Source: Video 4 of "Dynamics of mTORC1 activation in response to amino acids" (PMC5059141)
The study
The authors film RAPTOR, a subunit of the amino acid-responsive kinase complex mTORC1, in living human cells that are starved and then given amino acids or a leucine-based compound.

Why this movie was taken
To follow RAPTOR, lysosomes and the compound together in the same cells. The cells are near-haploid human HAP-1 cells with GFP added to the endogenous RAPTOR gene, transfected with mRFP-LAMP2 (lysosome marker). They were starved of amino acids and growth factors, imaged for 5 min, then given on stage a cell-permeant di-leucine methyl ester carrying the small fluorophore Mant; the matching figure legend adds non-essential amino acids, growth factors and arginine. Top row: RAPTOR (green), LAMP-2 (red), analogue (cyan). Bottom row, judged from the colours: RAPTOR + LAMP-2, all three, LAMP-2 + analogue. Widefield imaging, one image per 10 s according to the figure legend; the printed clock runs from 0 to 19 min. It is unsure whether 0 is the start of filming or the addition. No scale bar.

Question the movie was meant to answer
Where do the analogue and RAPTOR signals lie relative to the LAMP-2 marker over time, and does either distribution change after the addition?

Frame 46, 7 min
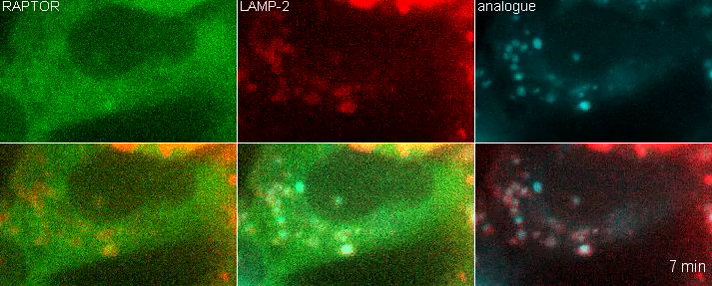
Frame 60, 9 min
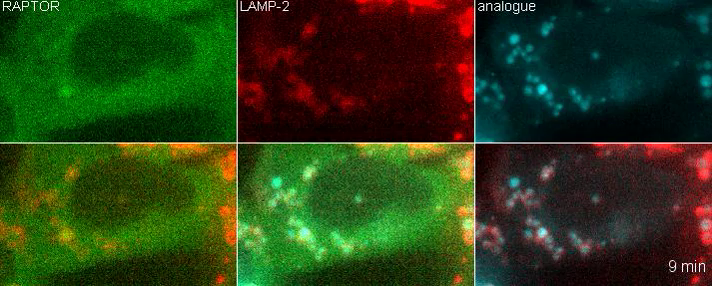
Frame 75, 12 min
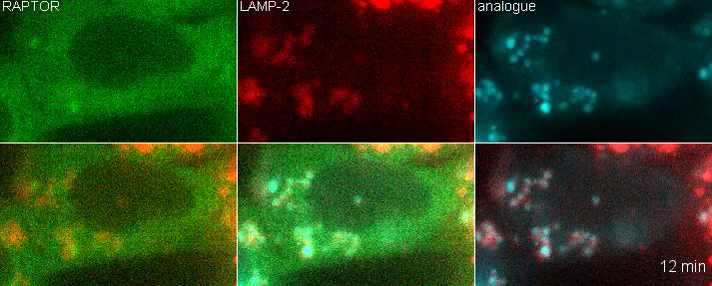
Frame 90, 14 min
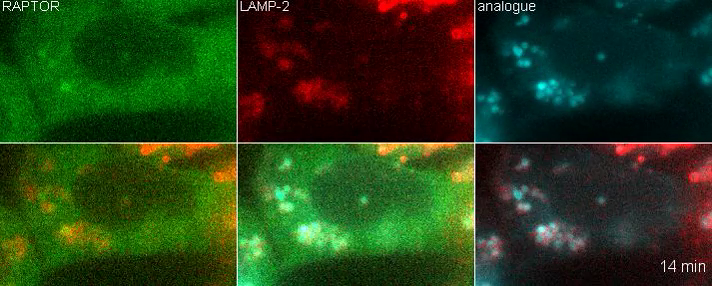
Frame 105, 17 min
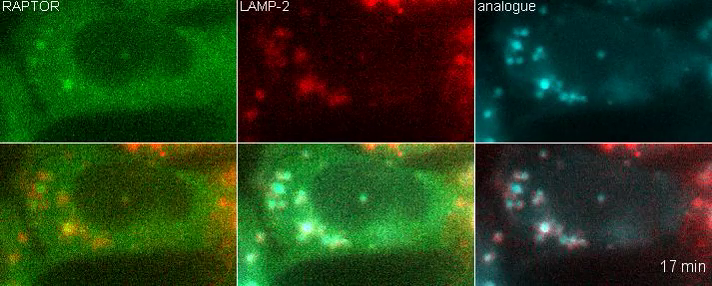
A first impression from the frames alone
A LAMP-2-poor, analogue-rich body gains RAPTOR-channel signal at nearly steady analogue. Frames: this body stays more strongly analogue-marked than LAMP-2-marked for over ten minutes, moves among lysosomes without visibly merging, and gains a spot in the RAPTOR channel around 12 min although its analogue is about level. Inference: it may be a lysosome with little transfected marker, an endosome recruiting mTORC1, a lipid droplet holding dye, or contents whose fluorescence is changing.

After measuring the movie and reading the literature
A marker-poor compartment slowly gains mTORC1-channel signal
In one cell, a single bright compartment that takes up a leucine-based dye but shows almost no transfected lysosome marker slowly gains signal, over about six minutes and at a flat dye level, in the channel used for RAPTOR, a part of the growth-control complex mTORC1; whether that signal is RAPTOR was not tested.

What cannot be settled comes first: this movie has no GFP-free control, no emission spectrum and no endogenous lysosomal staining. It shows one body in one cell. What is seen is a change in three colour channels; what the body is, and whether the green signal is RAPTOR, are untested.

The movie asks whether RAPTOR, a subunit of mTORC1, reaches organelles that fill with a fluorescent di-leucine analogue. The reader picked out one that fills with analogue but has little LAMP-2 and later gains RAPTOR-channel signal. It is there, and can be followed from frame 41 to 120 apart from doubtful crossings. Its LAMP-2 is near background in 51 of 67 frames, while equally bright analogue spots are usually marked. Between frames 51-60 and 91-107 its analogue changes by 3%, while its green contrast rises from 7 to 38; 16 of 17 late frames exceed every early one. The rise is a ramp from about clock 8.5 to 14.5 min.

The timing is not private to this body. LAMP-2-positive spots matched for analogue also rise, by about 7 to 15 grey levels, roughly half as much or less. The authors report that RAPTOR follows the analogue, that only some filled lysosomes become positive, and in Fig. 6F RAPTOR puncta keep rising after analogue puncta plateau. Fig. 6C is this cell, but no marker-poor recipient is mentioned in what I read.

A constant leak of dye light into the green channel is excluded, because the ratio rises fivefold at flat dye. A slow change in the contents' fluorescence is not: the rise is shared, scales with dye, and the green spot is as wide as the dye. An organelle of an overlapping untransfected cell also remains open, since this body's steps do not follow its marked neighbours significantly. Against a general rule that LAMP-poor dye bodies attract RAPTOR, other LAMP-poor detections average only 3 grey levels of green. Nor does holding the dye prove an acidic lysosome, as it persists when lysotracker staining is lost.

My best account is a lysosome-related organelle with little transfected marker recruiting RAPTOR late (about 0.45, inferred). mTOR on LAMP1-negative macropinosomes is known in stretched muscle cells, so a true LAMP-poor recipient would be a new case of a known kind. Video 1 shows few such spots. Imaging the analogue in parental cells in the green channel, then staining endogenous LAMP1, would decide.

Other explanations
1. Contents whose fluorescence changes (photoproduct, cleaved or aggregated dye, autofluorescence) seen in the GFP channel: about 0.22. For: direction shared by all bright analogue spots, rise scales with analogue, green as wide as the dye and no resolved ring; RAPTOR-GFP is very dim on the camera (about 102-250 counts displayed), so a weak second source would show. Against: at frames 41-60 A was near 0.07 and B about 0.2; late spots with analogue >60 range from -2 to 51 (5th-95th percentile). Organelle-specific chemistry could still give this.
2. Organelle of an overlapping untransfected neighbour cell: about 0.15. For: a neighbour at lower left has analogue and little red; A's steps do not correlate significantly with nearby marked bodies (0.15, 95% null 0.16, n = 52 steps). Against: A ranges beside this cell's nucleus.
3. Real recruitment to a compartment lacking LAMP-2 (late endosome, macropinosome, autophagic): about 0.13. For: LAMP-2 near background; the analogue also accumulates under GPN, when lysotracker staining is lost (Fig. 7D), and with concanamycin A, so its uptake does not prove an acidic lysosome. Against: stimulation by the analogue is EIPA-insensitive and the authors saw no macropinocytosis activation.
4. Constant spectral leak: <0.03; RAPTOR/analogue rises from 0.07 to 0.37 at flat analogue.
5. Lipid droplet with dye: <0.05; does not by itself give a delayed green rise.
Clipping, registration (within 1 px) and random noise were tested and do not explain it.

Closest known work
NEAREST: PMC5059141 (source, opened): same cell; delayed and heterogeneous RAPTOR arrival on analogue-filled organelles, treated as lysosomes. Left as new: one recipient with LAMP-2 near background.
PMC6518962 (passages opened): stretch recruits mTOR to phosphatidic-acid-rich macropinosomes devoid of Lamp1-mCherry in myotubes. Same: mTOR on a LAMP-negative body. Differs: stimulus, cell type, fixed staining, no amino acid dye.
PMC11567901 (passages opened): non-lysosomal mTORC1 active with exogenous amino acids; described as cytoplasmic, not as sitting on an analogue-filled body.
PMC5026700 (passages opened): terminal endocytic organelles differ in hydrolase activity and acidotropic-dye uptake; no RAPTOR.
PMC7224388 (search listing only): recycling of lysosomal membrane proteins after LLOMe damage; a lead, not tested.

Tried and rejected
Dropped on re-check: that A moves with this cell's marked bodies (correlation 0.15, null 0.16); that the body is acidic (the analogue persists under GPN); that it is the only LAMP-poor green spot (true only at the strict threshold).
Also rejected: a step at 12 min (it is a ramp); constant leak, clipping, misregistration. The cytosol falls while A rises, so bleaching does not make the rise. A first position for the nuclear spot was wrong and corrected. The first automatic link jumped between bodies and was replaced by anchored tracking. That tracker favours low red, so photometry was re-centred within 2 px on analogue alone; some selection may remain. Absence of merging cannot be judged at frames 46-50 and 108. A few of the 'other LAMP-poor' detections with green (frames 105-119) lie near A or B and may be them.

